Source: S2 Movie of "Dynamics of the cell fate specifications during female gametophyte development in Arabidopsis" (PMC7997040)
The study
The authors culture isolated Arabidopsis thaliana ovules in vitro and film the female gametophyte, which lies inside the maternal tissue of the ovule, to follow its nuclei, its division into cells and the specification of cell fates.

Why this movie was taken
It is part of the basic description of development, without a mutation or drug treatment. One ovule (Columbia background) is shown in a single panel by spinning disk confocal microscopy. Green is RPS5Apro::H2B–sGFP, a histone marker of nuclei; magenta is RPS5Apro::tdTomato–LTI6b, a plasma membrane marker. Surrounding ovule cells are labelled too; the female gametophyte is at the centre of the ovule in the first frame. Images were taken every 5 min. The printed clock (hr:min) runs from −11:20 to 09:25; zero is a reference event chosen by the authors. Scale bar 20 µm. The text does not say whether each frame is a single plane or a projection.

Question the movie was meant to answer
How do the shape of the female gametophyte, its nuclei and its plasma membranes change over time, and how do nuclear positions relate to where and when membranes form?

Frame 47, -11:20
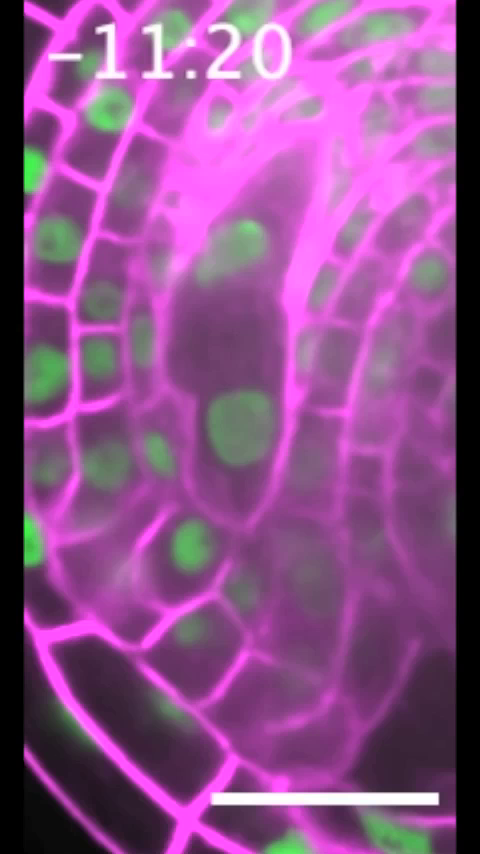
The female gametophyte is the haploid generation of the plant, enclosed in diploid maternal ovule tissue. From one surviving megaspore, three rounds of nuclear division without cytokinesis normally produce an eight-nucleate coenocyte. Membranes and walls then partition it into an egg cell, two synergids, a central cell with two polar nuclei, and three antipodals. Because fate follows position along the micropylar–chalazal axis, the movie asks where the nuclei lie when membranes enclose them. H2B–sGFP reports chromatin, and tdTomato–LTI6b reports plasma membrane, in gametophyte and maternal cells alike.

At this point the gametophyte is still a coenocyte: no membrane crosses its roughly 35 µm length. H2B signal sits in two groups, one large round nucleus toward the probable chalazal end and an irregular, possibly double profile toward the tapered, probably micropylar end, where the integuments converge. The nucleus-free region between them is probably the large central vacuole, which holds the two poles apart. I read this as two- or four-nucleate, since nuclei may overlap or lie out of focus. The smooth, rounded chromatin indicates interphase. Intense membrane signal around the tapered end may come from compressed nucellar cells. Below, integument cells are already walled and vacuolated, with some nuclei pressed to the periphery.

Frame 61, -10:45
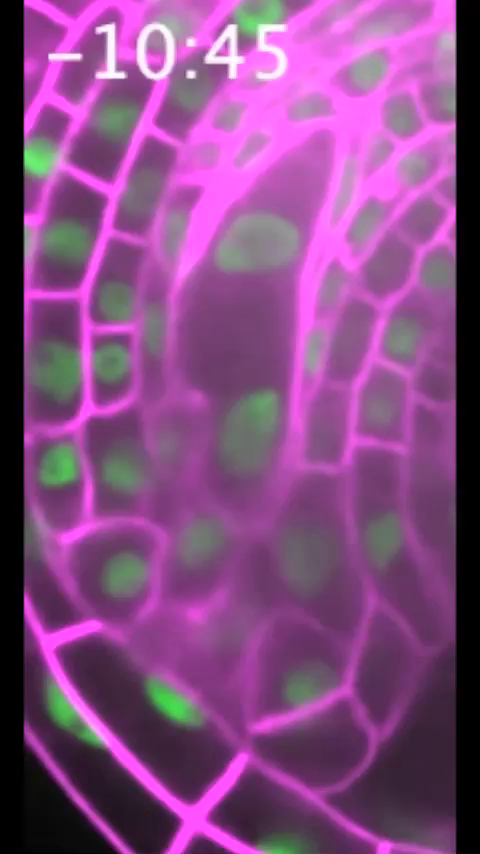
The gametophyte remains an interphase coenocyte, with one nucleus held at each pole and no membrane between them. The micropylar H2B profile, which I called irregular and possibly double, now resolves into a single smooth oval about 7 µm across, so the two-nucleate stage is the better reading, although a nucleus out of focus can't be excluded. The chromatin shows no condensation into chromosomes, so mitosis has not visibly begun. The broad nucleus-free zone persists between the poles, consistent with a central vacuole confining each nucleus to its own cytoplasm.

The chalazal nucleus goes from nearly round to egg-shaped, with its long axis roughly along the gametophyte. Cytoskeletal pulling could do this, but the focus shifts over the same 35 minutes: maternal walls and nuclei change throughout the ovule, and the chalazal boundary blurs. A different optical section may therefore explain much of it, as well as the flattened nuclei now sharp against the walls of vacuolated integument cells.

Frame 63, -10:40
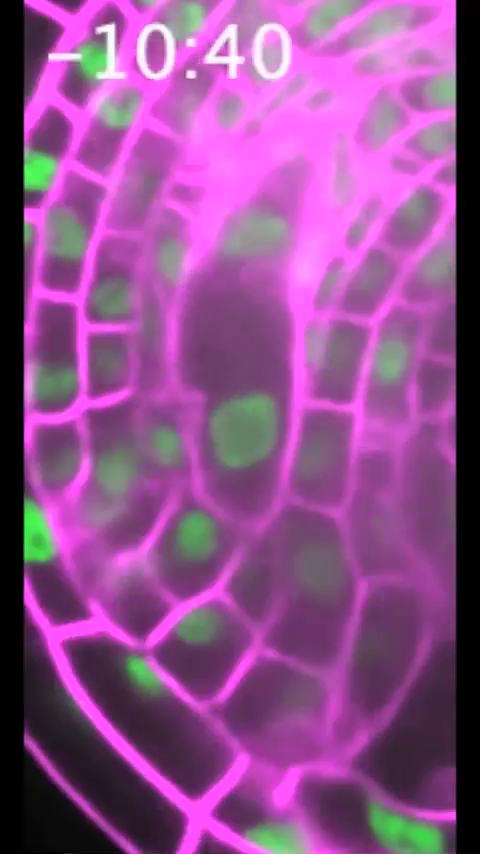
The gametophyte shows no developmental step in these five minutes: it still has one interphase nucleus at each pole, with no chromosome condensation and no membrane between them. The surrounding walled cells appear to swap outlines and nuclei all at once. Plant cells cemented together by walls cannot rearrange that fast, so the optical plane has moved through the ovule.

This plane cuts the chalazal nucleus as a broad, rounded profile, and the micropylar one as a smaller, dimmer profile. The chalazal nucleus's earlier egg shape was therefore probably a matter of sectioning, which weakens the idea of cytoskeletal pulling.

The chalazal end is now bounded by a continuous, rounded LTI6b-labelled membrane that separates it from the maternal cells below. Between the nuclei lies a dark, sharply edged region lacking H2B signal and darker than the cytoplasm around the chalazal nucleus. That supports a large central vacuole, which probably helps keep the two nuclei at opposite poles before their next division.

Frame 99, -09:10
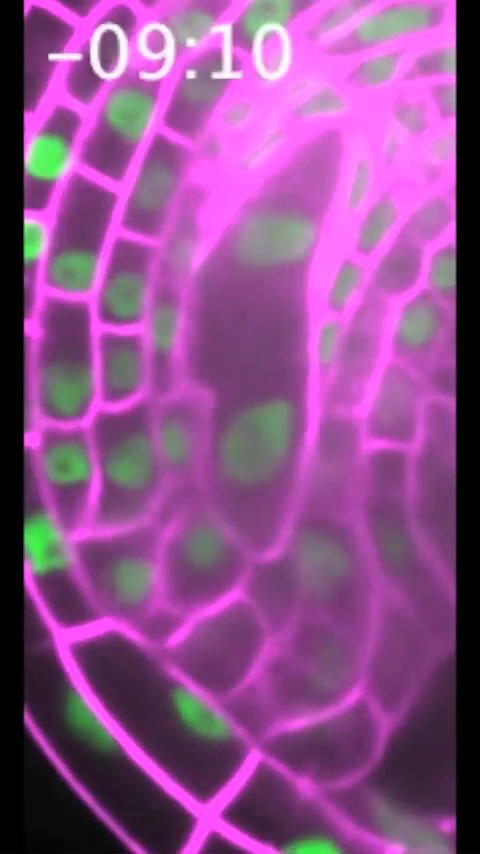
The gametophyte is still a two-nucleate interphase coenocyte, with smooth H2B signal at each pole and no membrane crossing it. Its visible profile has lengthened by roughly 10–15%, to about 39 µm, with both ends becoming more tapered, probably through turgor-driven growth, although a slow focal change could expose more of each tip. The nuclei have barely separated, so much of the added length lies beyond them.

The chalazal nucleus has stayed egg-shaped for over an hour, with its narrower end toward the vacuole, and the micropylar nucleus is blunt on its vacuolar side. My earlier dismissal of this shape as mere sectioning was too strong: cytoskeletal tension or vacuolar pressure may be deforming these nuclei.

The maternal tissue is active meanwhile. At −10:30 and −10:25 an integument cell holds a compact, bright H2B bar across its long axis, a metaphase plate; by −10:20 two fainter masses have moved apart along the cell and then round up, so the cell completes mitosis out of step with the gametophyte. In a large vacuolated cell, the nucleus crept about 6 µm along the inner wall, probably carried within thin peripheral cytoplasm by actin.

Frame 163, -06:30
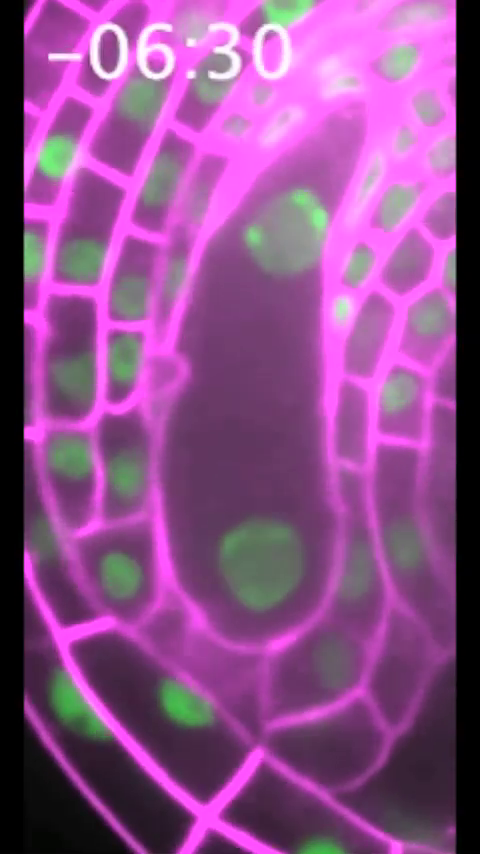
The two-nucleate coenocyte is expanding rapidly, mainly toward the chalaza, as its central vacuole probably takes up water. The gametophyte becomes about a quarter longer and, at its widest, about a third broader (12 to 16 µm), with its chalazal half broadening most and growth faster after about −08:15. Most outer integument walls stay in register, so refocusing alone is unlikely. Nucellar cells along the chalazal flank lose their profiles as the gametophyte fills that space, probably crushed or degenerating, as nucellus does in other ovules.

The nuclei move about 60% farther apart, almost entirely because the chalazal nucleus travels. It moves farther than the chalazal membrane does, suggesting that vacuolar enlargement, perhaps with cytoskeletal pulling, drives it toward the pole. Both nuclei round up, which weakens simple vacuolar pressure as the cause of their earlier deformation.

From about −07:50, bright H2B foci emerge at the micropylar nucleus's rim; the chalazal nucleus's are fewer and weaker. These could be chromocentres or early prophase condensation. No chromosomes have separated and no membrane divides the coenocyte.

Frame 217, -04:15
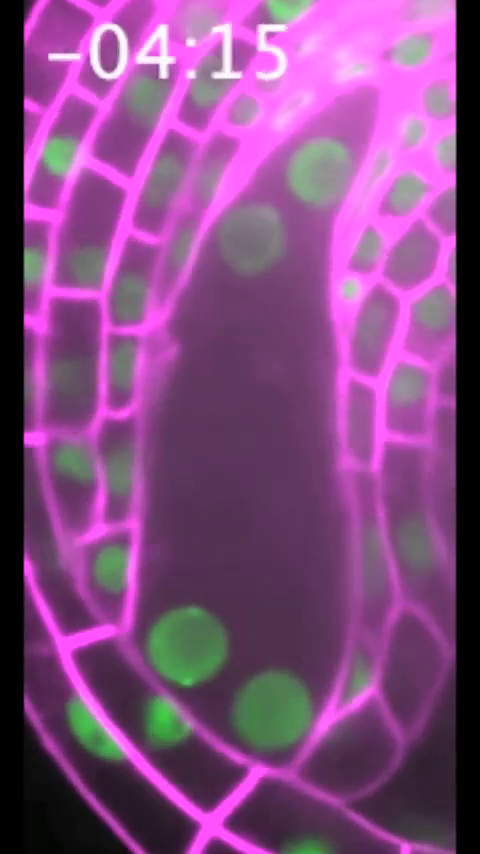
The gametophyte goes from two nuclei to four through a synchronous mitosis at both poles, without cytokinesis. The two nuclei pass through each stage together: chromosomes condense by −06:20, gather into compact metaphase masses at −06:15 and separate in anaphase at −06:10. This agreement within the five-minute sampling probably reflects cell-cycle regulators shared through one cytoplasm, and it confirms the two-nucleate reading. The rim foci seen earlier lead directly into this condensation.

Sister chromatin masses move from about 4 to 7–8 µm apart between −06:10 and −06:05; the inner sister of each pair then dims as it leaves focus. Chromatin decondenses into round nuclei by about −05:45, and swelling then slows. The inner sisters lie toward the vacuole at first, but by −05:20 they have come closer to their polar partners; the chalazal pair then spreads obliquely. Vacuolar expansion, cytoskeletal transport or both may drive this. No LTI6b-labelled membrane forms between sisters, so they remain in one coenocyte.

The gametophyte also extends chalazally until it abuts the integument, while the intervening cell profiles narrow and vanish, consistent with nucellar crushing or degeneration. Small rim foci in a chalazal interphase nucleus at −04:15 are probably chromocentres.

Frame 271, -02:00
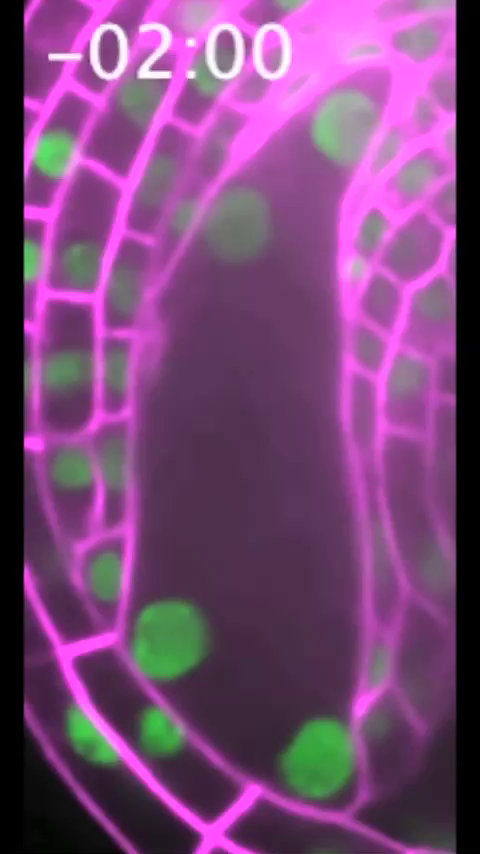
The four-nucleate coenocyte stays in interphase and spreads its nuclei out at each pole. Centre-to-centre spacing grows by about 80% in the chalazal pair and 40–50% in the micropylar pair, while the gametophyte widens only about 15% near its chalazal end, so cell growth alone cannot explain it. The outer nuclei migrate steadily into the chalazal corner and micropylar tip. The inner chalazal nucleus first shifts chalazally until about −03:25, lingers there for about an hour, then from about −02:20 slides back along the flank. These separate paths suggest cytoskeletal transport through peripheral cytoplasm, perhaps with vacuolar pressure between sisters.

After about −02:45 both chalazal nuclei lose their roundness, the outer becoming oval and then angular, consistent with pulling or pressing against the cell edge. The outer nucleus's H2B brightens, from new histone loading or better focus, but no chromosomes condense. The gametophyte bulges into its chalazal flank, where a maternal cell narrows, probably compressed. Still no membrane separates the nuclei.

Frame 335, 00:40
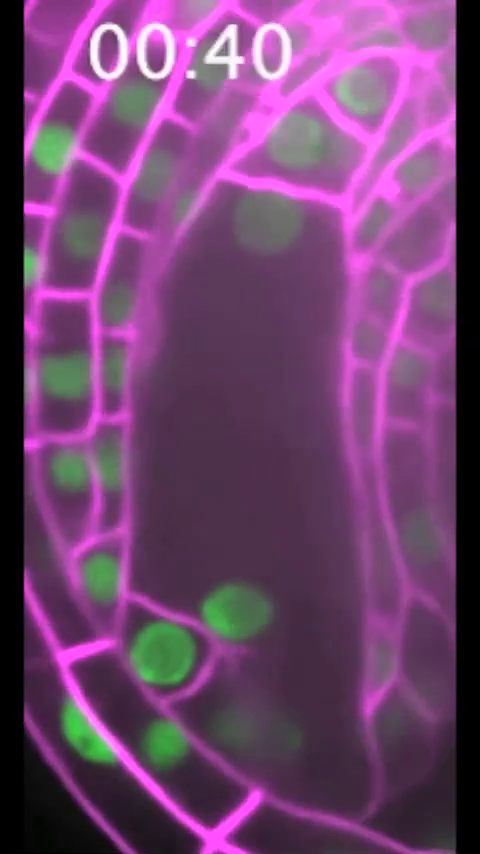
The gametophyte completes its third mitosis and at once begins to cellularise. Rim foci persist in the four nuclei until −00:30 while the chalazal nuclei shift: the inner moves toward the vacuole and the outer leaves its corner. Chromosomes condense at −00:25, reach metaphase by −00:20 to −00:15 and have separated at both poles by −00:10, so division is again nearly synchronous.

The sister pairs can be read at −00:10. Each inner nucleus divides along the long axis, leaving one daughter toward the vacuole, the probable polar nucleus, and one toward its pole. The micropylar polar nucleus is therefore sister to the probable egg nucleus, and the outer division gives the tip nucleus and its sister, the probable synergid nuclei. The outer chalazal daughters are a blurred, out-of-focus pair.

Unlike the previous mitosis, this one is followed by membranes within minutes. LTI6b signal appears between the inner chalazal sisters at 00:00 and at both poles by 00:05, starting at the nearer flank. The micropylar septum spans the cell by 00:20; by 00:30 membrane encloses the first probable antipodal; by 00:40 another partition separates the tip nucleus from the probable egg. In other work the third mitosis is accompanied by phragmoplast and cell plate formation [PMC3778002], which would place membrane between sisters. The polar nuclei still lie at opposite poles, so partitioning precedes their meeting.

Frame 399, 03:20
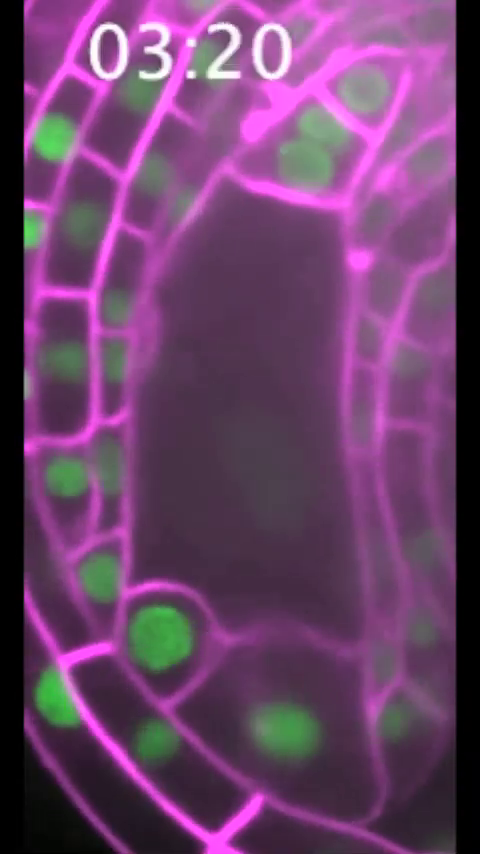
The female gametophyte finishes partitioning, and its polar nuclei meet in the central cell. From the first antipodal cell an LTI6b-labelled membrane, a short stub at 00:40–00:50, extends about 7.5 µm in half an hour and reaches the opposite flank by 01:20, closing off the chalazal pole. The chalazal polar nucleus crosses just above the advancing membrane edge, so the two may be linked, or may simply share the same cytoplasm. Behind the membrane, two blurred H2B profiles lie side by side until about 01:25, after which one dominates; they are probably the other two antipodal nuclei, but no membrane between them is resolved. Both antipodal boundaries then bow into the central cell, probably through turgor differences or growth.

The chalazal polar nucleus dims after 01:45 but can be followed micropylarly along its flank. The micropylar one leaves the septum at about 01:40 and travels chalazally along the other flank. By about 02:45 they come together near mid-cell as two faint, adjacent lobes and stay paired to 03:20, so each has travelled. Actin-based transport around the vacuole is likely; fusion cannot be judged.

In the egg apparatus, the sister of the micropylar polar nucleus lies against the septum, the typical place for the egg nucleus. The second synergid nucleus becomes distinct between it and the tip cell, with no membrane resolved between them.

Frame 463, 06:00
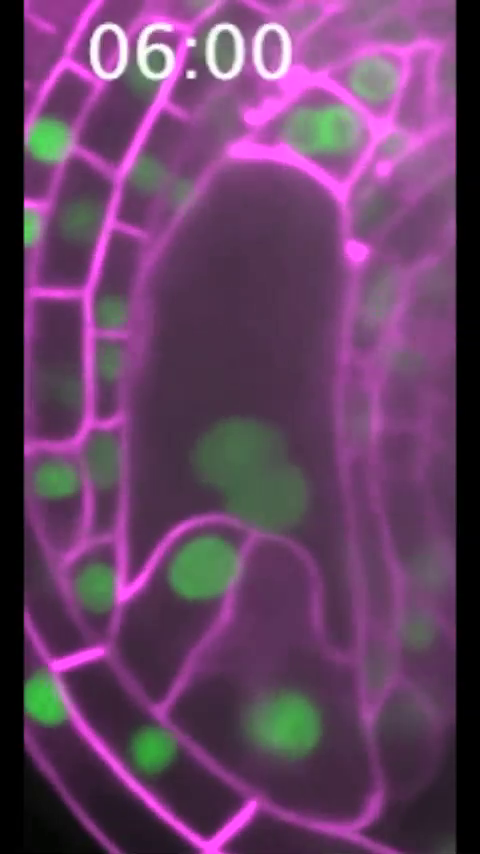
The central cell's paired polar nuclei come back into focus by 03:50 as two overlapping H2B profiles, then travel together: toward the micropyle until about 04:20, back chalazally, and by 05:10–06:00 to a place just above the antipodals. Travelling together suggests they are tethered or share actin-based transport. Two outlines persist, so fusion isn't visible, though blur and overlap in depth limit that judgement.

At about 04:00 the micropylar septum, which had bulged slightly toward the central cell, suddenly reverses. It shifts about 2 µm micropylarly within 25 minutes, then keeps bowing more slowly into the egg apparatus. So quick a swing suggests a change in pressure balance across a compliant new wall. The first antipodal meanwhile elongates by roughly half into the central cell, its nucleus moving to the leading tip above a dark, probably vacuolar region. Its neighbour domes up too, mainly after 04:40. Central-cell turgor alone cannot explain both bulges; antipodal growth or a pressure gradient from chalaza to micropyle probably does.

The two nuclei sharing the space behind the septum pivot around each other, from one behind the other to side by side, with a bright band where they overlap. The probable egg nucleus thus loses its distinct place nearest the septum, although its continuous movement still identifies it.

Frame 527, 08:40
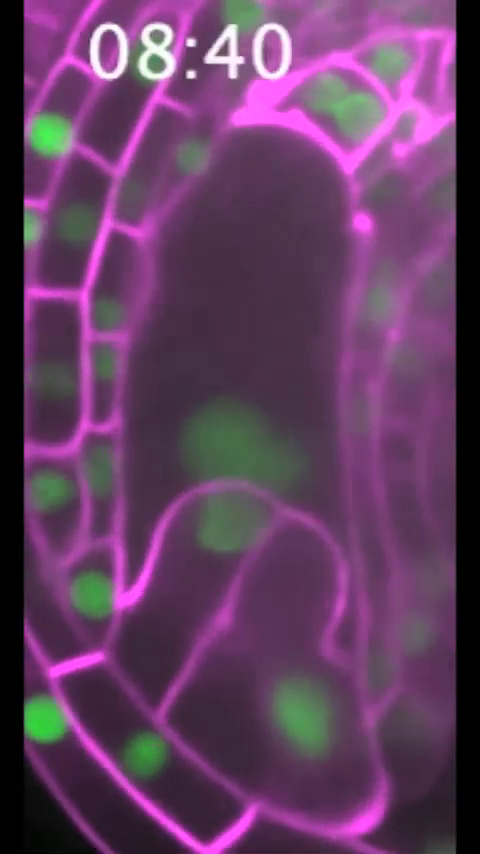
The visible layout persists, but its cells keep growing at unequal rates. The central cell advances micropylarly, carrying the septum and egg apparatus with it, while the neighbouring integument walls barely move. This fits turgor-driven expansion. Both antipodals meanwhile dome farther into the central cell, the second mainly after 07:20, when it widens into a rounded lobe. The first antipodal's nucleus travels to its tip by 07:50, then dims and appears partly flattened, possibly pressed by its vacuole or leaving focus.

The polar nuclei stay paired beside the antipodals for the whole interval, shifting only slightly and sitting side by side by 07:50. They were still distinguishable then, so later blurring does not demonstrate karyogamy. In Arabidopsis they fuse before pollination [PMC7586128].

In the egg apparatus, the bright central band shrinks as two H2B profiles separate. It was therefore probably depth overlap rather than condensed chromatin, supporting two nuclei. The pair keeps pivoting in the same sense, so the nucleus that first lay against the septum, probably the egg's, is now the one farther along the flank, and the one lying deeper in the angle of the septum is probably the synergid's. They overlap for hours during the turn and no membrane is resolved between them, so this assignment is tentative.

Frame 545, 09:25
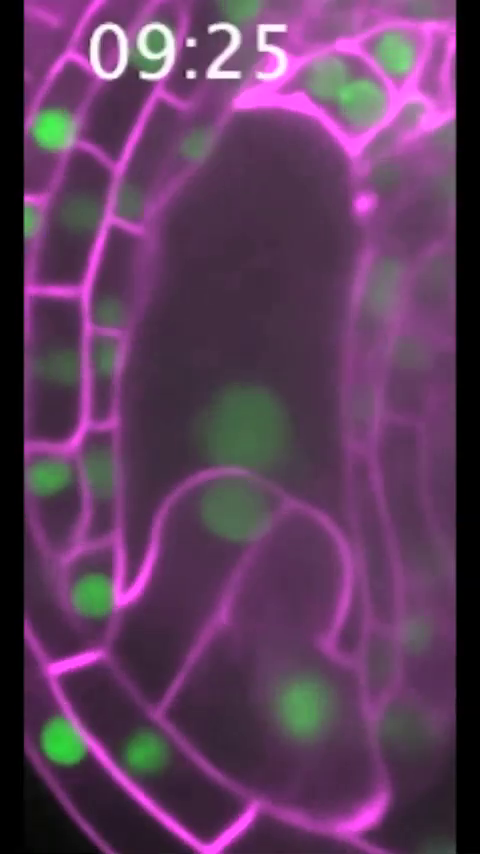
The central cell keeps its polar nuclei beside the antipodals, and they now present as one round H2B profile. The second nucleus's faint shoulder fades unevenly and is indistinct by 09:20. This could be karyogamy, but the remaining profile is no larger than the main one at 08:40, so one nucleus sliding behind the other or out of focus is at least as likely. The movie therefore ends with the polar nuclei together but fusion unproven.

The antipodals continue doming slightly into the central cell, allowing for a small drift of the whole ovule. The first antipodal's nucleus stays at its advancing tip and looks rounded from 08:50, which weakens my suggestion that its vacuole was flattening it. The second's nucleus rounds up too, by shape change, rotation or refocusing.

Two nuclei remain in the egg apparatus without a resolved membrane between them, while the probable synergid nucleus at the micropylar tip becomes clearer. No new partition forms, so the layout is stable.

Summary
The female gametophyte grows first as one multinucleate cell, multiplying nuclei at opposite poles around a probable vacuole, then partitions by nuclear position. From −11:20 to −06:30 it held one nucleus at each pole and enlarged toward the chalaza as neighbouring nucellar profiles vanished. Synchronous mitoses followed, with anaphase at −06:10 and again between −00:15 and −00:10. Between them, sister nuclei spread apart, probably by cytoskeletal transport, and by −02:00 the coenocyte was about twice its starting length. Only the later division was followed by membranes, visible from 00:00–00:05. The micropylar septum spanned the cell by 00:20 and the chalazal membrane by 01:20, separating the probable egg apparatus, the central cell and the antipodal region. The polar nuclei, left outside these partitions, met near mid-cell by about 02:45 and from 05:10 stayed beside the antipodals, with fusion unproven. Through 09:25 the antipodals grew into the central cell while the central cell advanced micropylarly. A seven-celled layout is likely but inferred: the outer antipodal nuclei were seen only as a blurred pair, and neither the boundary between them nor that between two egg-apparatus nuclei was resolved.

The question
The movie answers it partly. Shape is clear: a narrow, tapered cell about 34 µm long becomes a broad one about 66 µm long (−11:20, −02:00), then is subdivided. Four well-separated nuclei still have no membranes between them at −02:00, so spacing alone does not trigger partitioning; membranes appear 10–15 minutes after the last anaphase. They form between the sisters of each inner division, starting at the nearer flank and extending across, and leave one nucleus per pole in the central cell. The micropylar polar nucleus is thereby sister to the probable egg nucleus, and the chalazal one to the first antipodal nucleus. Nuclear position and the division axis therefore predict partition location, and polar nuclei meet only afterward. Nuclei and membranes outside focus limit the count and fate identification. One unperturbed ovule shows correlation, not causation.

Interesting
1. The antipodals enlarge greatly into the central cell (03:20–09:25), the first by nearly 90% in length. Other wild-type ovules filmed in the study show similar domes, so this is not peculiar to one ovule. It could reflect active growth, a turgor difference or an effect of culture. The growth is clear, its cause uncertain. Comparing volumes in planta and in vitro, with osmotic shifts or laser ablation of single cells, would separate these.

2. The polar nuclei stay beside the antipodals from 05:10 to 09:25, whereas in another ovule of the study they meet and settle beside the egg nucleus, the side where the central cell nucleus usually lies in mature Arabidopsis. Delayed transport, displacement by the antipodals or variation between ovules are possible. I am confident of the position, not its meaning. Longer filming with actin and nuclear-envelope markers, plus central-cell-specific actin disruption, would test transport and fusion.

3. The micropylar septum reverses its curve abruptly at about 04:00, moving about 2 µm in 25 minutes, then bows steadily into the egg apparatus through 09:25. This suggests a pressure imbalance acting on a compliant new wall. I am confident of the reversal. Wall stains, osmotic treatments and laser puncture of the central cell could distinguish these.

